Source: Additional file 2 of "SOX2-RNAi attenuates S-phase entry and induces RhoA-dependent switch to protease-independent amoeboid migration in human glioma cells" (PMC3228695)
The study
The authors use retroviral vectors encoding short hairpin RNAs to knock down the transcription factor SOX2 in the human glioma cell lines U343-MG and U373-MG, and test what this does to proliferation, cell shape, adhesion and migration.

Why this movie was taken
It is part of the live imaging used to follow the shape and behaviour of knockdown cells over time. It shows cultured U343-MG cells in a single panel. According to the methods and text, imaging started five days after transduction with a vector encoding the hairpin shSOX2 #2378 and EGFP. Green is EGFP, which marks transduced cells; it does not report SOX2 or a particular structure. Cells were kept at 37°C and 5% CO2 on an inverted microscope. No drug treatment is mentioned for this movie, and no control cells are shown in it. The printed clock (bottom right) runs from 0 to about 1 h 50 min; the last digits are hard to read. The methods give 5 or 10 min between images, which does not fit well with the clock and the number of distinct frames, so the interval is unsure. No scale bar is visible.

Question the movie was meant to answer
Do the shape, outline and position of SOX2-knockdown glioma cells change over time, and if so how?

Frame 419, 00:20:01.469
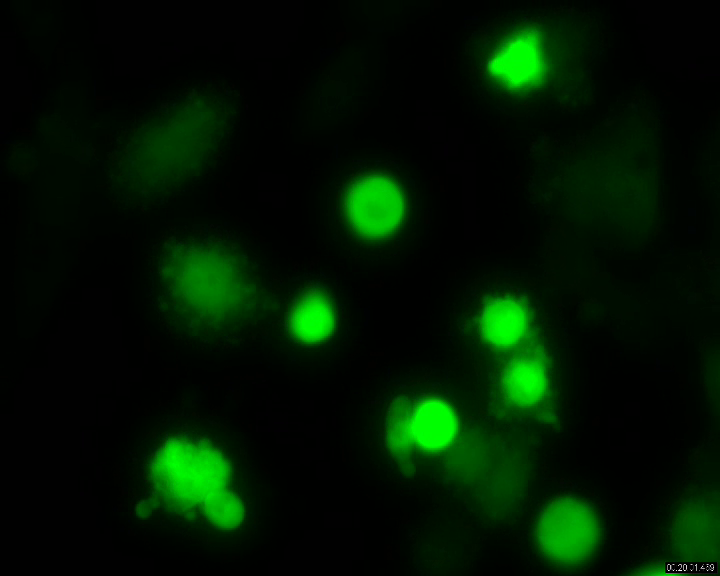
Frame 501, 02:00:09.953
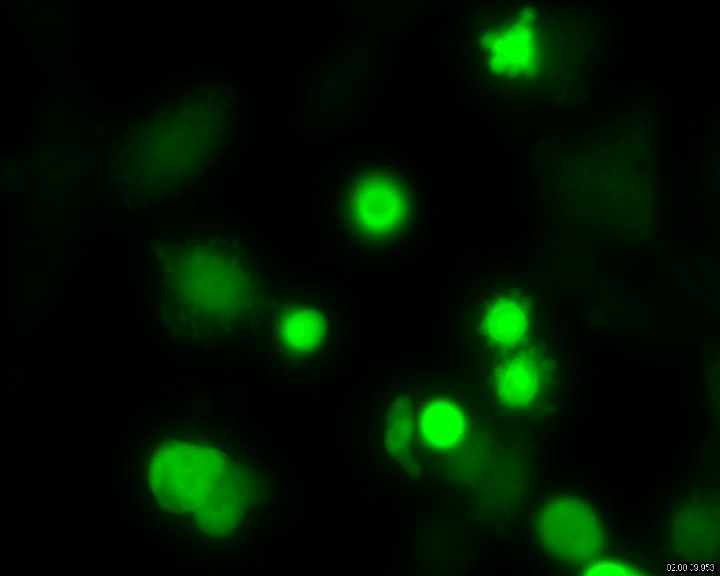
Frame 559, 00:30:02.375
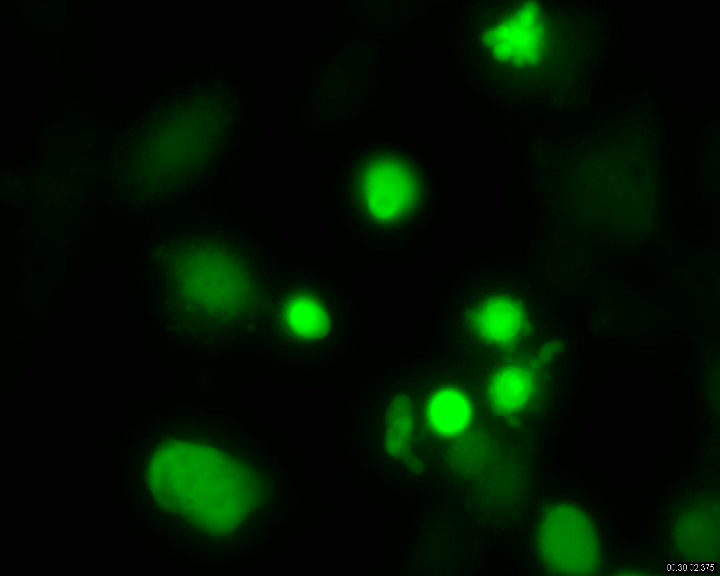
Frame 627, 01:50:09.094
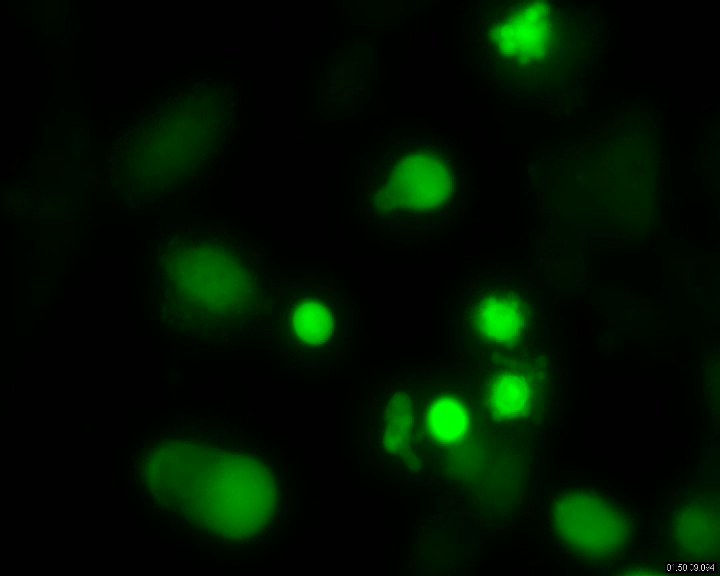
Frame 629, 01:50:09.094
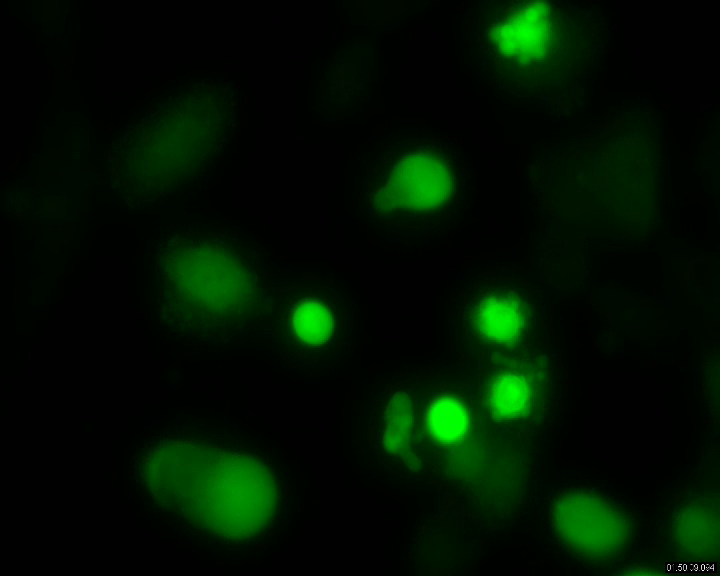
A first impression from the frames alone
A long-quiet sphere lifts or tips and travels off a fixed knob. Seen: after several hours as a smooth sphere, the cell's outline blurs while a central ring becomes sharper. The ring then comes to the edge as a knob, and the body moves nearly its own diameter away, leaving a tapering neck. Inference: the body may rise or roll on a hidden foot before moving. This could be detachment on a tether, or the onset of polarised amoeboid movement with a uropod-like rear. A quiet, rounded knockdown cell is therefore not necessarily finished, although the motion may be passive.

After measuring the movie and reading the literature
Quiet round cell leans off a near-fixed knob
One SOX2-depleted glioma cell that had sat as a smooth ball for about six hours slowly blurs, then its body shifts about three quarters of its own width while a small knob on its rim stays almost in place; whether the cell crawls, or is passively drawn off a last attachment, was not and cannot be tested from this film.

What could not be tested comes first: no z-stack, tracer beads, adhesion marker, death dye or control movie exists, so lift, attachment and force are inferred. The full sequence was seen in 1 of 11 cells followed in the last run.

The film is a set of 10-min images in five runs, about 11.8 h if there are no gaps. After blebbing, the upper-central cell rounds and is nearly still for about 5.8 h.

It then changes slowly. From about frame 343 its rim alone blurs, the edge gradient falling from 0.089 to about 0.05 while neighbours show no such fall. A central ring gains contrast until frame 501 and shrinks from 15 to 11 px radius. The body may be rising over a small basal part, but a defocused ball may also show a ring; two other round cells lacked one, yet they did not blur, so that control is weak.

In the last run the ring becomes eccentric and continues as a knob at the lower left. Measured the same way at both ends, the knob edge creeps 5 px while the far edge advances about 36 px. The whole-cell centroid goes 45 px, 0.75 diameters. Adherent neighbours stay, and GFP falls about as in other cells, so stage drift and rupture are unlikely.

Additional file 3 gives a partial repeat in one cell: a knob stays roughly in place while the body swings away. Its blur, however, appears and clears with the acquisition restart, so it does not confirm the slow lift, and the automatic knob track was noisy.

The cause of the shift is open and the balance moved against crawling. In the last run 6 of 11 cells went more than 5 px right and none went left by that much, a bias absent from two earlier runs; the shift follows a restart. Against simple flow, the loosest neighbour and the touching pair did not follow and vertical directions differ. I put passive displacement or detachment at 50%, active movement at 35%.

The paper already states that rounded cells later move, appears to show this cell in Fig 6d up to the sphere stage, and shows fixed cells with a single ezrin/CD44 knob. Its population data show no caspase-3 cleavage. What is left as new is the late sequence, with the knob at the stationary end. In the nearest opened work, pear-shaped stable-bleb cells also carry ezrin and adhesion molecules at the rear, but do not migrate on open 2D substrates. This is a new case of a known kind.

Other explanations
1) Passive drift or pull on a tether: 50% for the lateral phase. For: 6 of 11 rightward, 0 of 11 leftward, last run only; onset near restart. Against: 'mid' and the pair do not follow, vertical directions differ (-17 to +20 px), step correlations weak or mixed (n=11 steps).
2) Optical ring from defocus: early concentric ring purely optical 35%; the later knob and shift optical under 5%. For: concentric until 551, follows the body's drift, contrast rises as the rim blurs. The control was weak: two other round cells show no ring (contrast 0.007 or less), but neither blurred comparably, so they do not rule this out. Against: continuity in place with a sharp knob edge.
3) Knob is a new leading protrusion: about 5%. It lies opposite to the movement and does not advance.
4) Rupture: disfavoured by ordinary GFP loss. Early apoptosis or anoikis with intact membrane: about 15%, not tested in this cell. The paper finds no caspase-3 cleavage and low sub-G1 in the population (Fig 3), which does not clear a single cell.
5) Stage, focus or splice as sole cause: rejected; adherent neighbours stay in place and in focus.

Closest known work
Nearest: PMC3228695 (source, opened in passages and figures): same cells; rounding, weak adherence, later movement, single ezrin/CD44 knob. Left as new: the late sequence in the Fig 6d-like cell, with the knob at the stationary end.
PMC4328143 (opened in passages): pear-shaped zebrafish stable-bleb cells with ezrin, integrin and cadherin at the rear. Same shape logic; but they fail to migrate on 2D substrates without confinement, which counts against active movement here.
PMC10165398 (opened in passages): partial adhesion loss drives ROCK- and ERM-dependent rounding and detachment in HeLa; enzyme-induced, minutes, retraction fibres instead of one knob.
PMC3782453 (opened in passages): ezrin at both front and tail of invading macrophages in 3D.
PMC3619129 and PMC13364714: abstract openings only; ERM in T-cell uropods, CD44 in confined bleb migration.

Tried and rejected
Stage drift and global focus change rejected for the main movie. GFP leak rejected. Common drift tested by step correlation (mixed, 11 steps) and by net displacement per run (6 of 11 rightward, a check with 26 and 34): this came out against the active reading, whose probability was lowered. Ring control in two other round cells: no ring, but no comparable blur, so inconclusive. Log-contrast peak as a knob centre jumped about in the main movie and the automatic knob track was noisy in Additional file 3; neither is used for a precise position. The thr-60 tip positions of a check track the halo before about frame 577. Automatic detection of the bottom-edge cell found nothing though it is visible; its motion is by eye. Searches found no direct match.

